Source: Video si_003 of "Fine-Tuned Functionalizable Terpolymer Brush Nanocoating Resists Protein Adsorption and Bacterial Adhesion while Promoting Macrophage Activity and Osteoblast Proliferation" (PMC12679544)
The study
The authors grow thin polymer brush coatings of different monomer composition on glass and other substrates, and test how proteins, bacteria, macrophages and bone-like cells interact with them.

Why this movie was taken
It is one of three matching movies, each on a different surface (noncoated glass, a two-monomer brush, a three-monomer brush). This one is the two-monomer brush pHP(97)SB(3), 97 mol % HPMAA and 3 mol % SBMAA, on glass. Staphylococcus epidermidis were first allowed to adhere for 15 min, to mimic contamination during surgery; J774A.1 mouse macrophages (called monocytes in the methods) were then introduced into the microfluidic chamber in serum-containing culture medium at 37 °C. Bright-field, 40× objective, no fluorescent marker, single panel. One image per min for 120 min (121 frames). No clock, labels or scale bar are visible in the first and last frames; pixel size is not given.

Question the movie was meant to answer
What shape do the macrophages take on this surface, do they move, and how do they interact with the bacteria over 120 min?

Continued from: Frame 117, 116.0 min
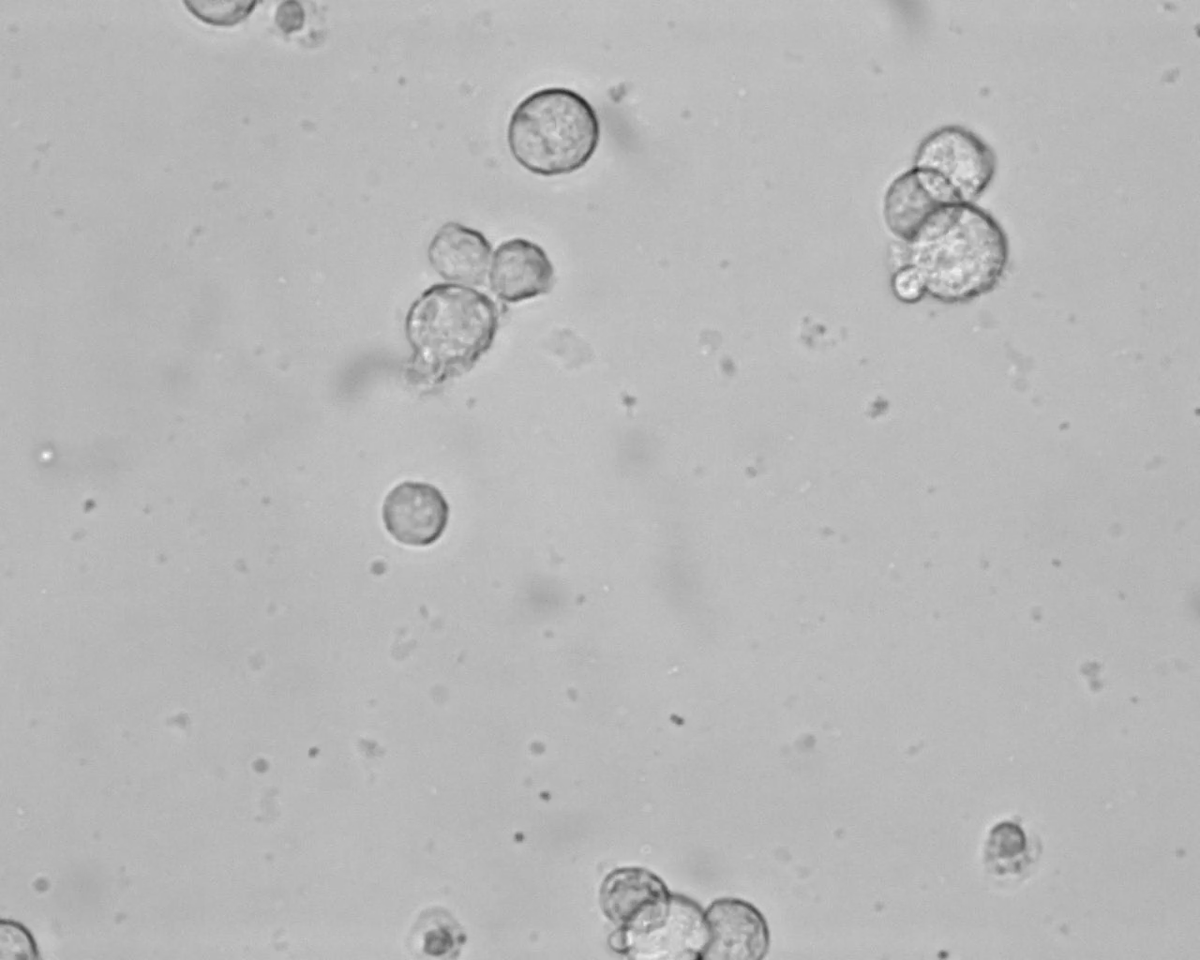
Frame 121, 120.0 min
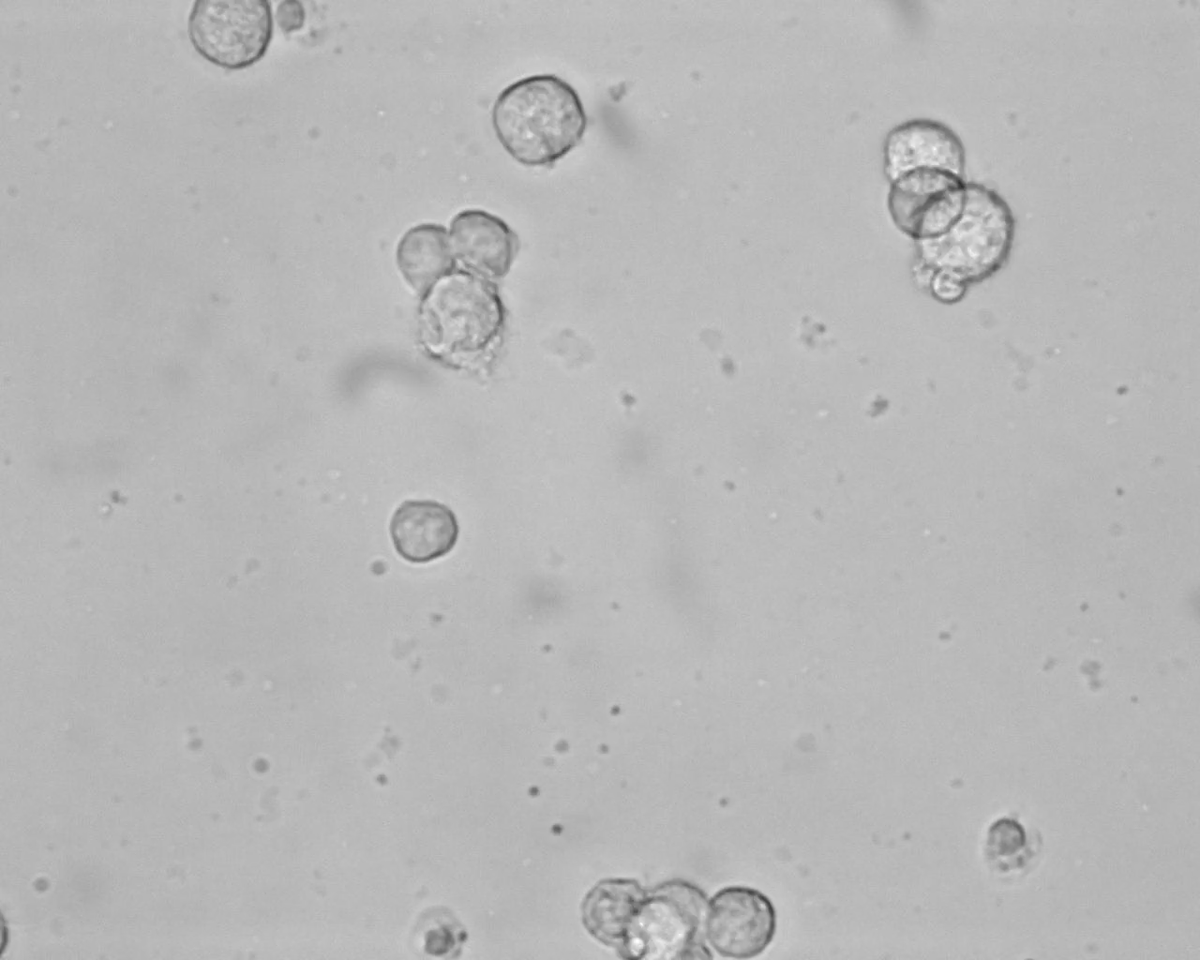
The macrophages end the two hours as they began, rounded and mobile on a brush that still gives them no lasting anchorage. The trio's upper cell shows this within a minute: it draws out into a ragged point at 117 min and is nearly round by 118 min, probably an actin-driven protrusion that failed to hold. The large cell stays tapered toward its granular fringe until about 119 min, then becomes rounder as the fringe swings to its other lower flank and the small pair pivots around it. A turning cell explains this better than the directed, trailing tail I considered at 116 min.

One daughter cell, already overlapping its sister, slides further over or under their neighbour at 119 to 120 min, and the neighbour's knob turns too; neither daughter has flattened over 20 min after division. Another macrophage moves in from the edge of the field and comes to lie against a shrunken body; it too is round.

The trio's small body now lies in overlapping outlines, so uptake stays unproven. A few specks remain fixed on the brush, out of reach of any macrophage. The movie shows no proven bacterial engulfment, though unmarked uptake could be missed; crediting the brush needs the glass comparison.

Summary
Macrophages spread when integrins grip adsorbed protein and let actin push against a stable foothold. Brushes like this one generally resist protein adsorption, and here the cells behave as if that foothold were missing. They start near-spherical at 0 min and are still rounded or angular at 120 min, with no broad, flat lamella at any time.

Their cortex is active throughout. The large cell scallops from 29 to 34 min and folds at 81 min, and one trio cell throws out a spiky fringe at 105 min. Each protrusion is lost within minutes, probably because nothing anchors it. The cells pivot, shift and climb over neighbours, stacking at 49, 57, 70 and 80 min, so they seem to hold each other more firmly than the surface. Groups move in different directions while shrunken bodies stay fixed, so uniform drift cannot explain everything. One macrophage divides between 92 and 97 min. One cell carries a dark particle that may be captured; no engulfment is proven.

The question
Shape is clear: the macrophages stay round, with brief points, ruffles or blebs but no spreading (0, 35, 81 and 120 min). In the matching movie on noncoated glass, at least four of about eleven macrophages spread or elongate, the first by about 10 min, while others stay round. The lack of spreading here therefore fits a surface effect, though that is one field per surface. Movement is also clear, but its cause is not: the trio and the large cell's cluster travel two or more cell diameters, the upper central cell ends near its start, and rolling, weak crawling and drift are not separable.

Interaction with bacteria is only partly answered, because few are there to meet. The glass field starts with more than 500 stationary specks of bacterial size; this one has fewer than 20, and staphylococci cannot be told from debris. A dark speck of about 3 by 2 µm is seen with the trio's middle cell from 2 min on, at times on its edge and, for most of 62 to 74 min, steadily inside its outline. That suggests capture, but not depth or identity.

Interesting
1. A macrophage divides at 92 to 97 min, and its daughters stay rounded and in contact to 120 min. A rounded macrophage on the three-monomer brush also divides, at about 91 to 96 min, so proliferation may not require spreading on these surfaces. I am confident of both divisions but not of their frequency. Longer imaging with a DNA dye would give division and death rates on each coating.

2. Three shrunken, probably dying bodies stay fixed for 120 min while living cells wander and a fourth such body drifts out of view within about 10 min. Dying cells may expose material that sticks to the brush, or may have landed on coating defects. The immobility is clear; its cause is a guess. Annexin V and propidium iodide, with coating maps, would test it.

3. Contact does not lead to capture in two encounters: a speck lies against the lone cell at 76 to 78 min and leaves, and a clump of specks touches the far pair's vesicle at 76 min, moves off and settles on the brush by 90 min. Weak anchorage need not mean poor clearing: earlier work on hydrated PEG coatings reported more macrophage migration and phagocytosis of S. epidermidis than on uncoated surfaces (discussed in PMC3172284). The contacts are clear, the particles' identity is not. Fluorescent staphylococci, with and without opsonisation, would separate poor recognition from poor grip.

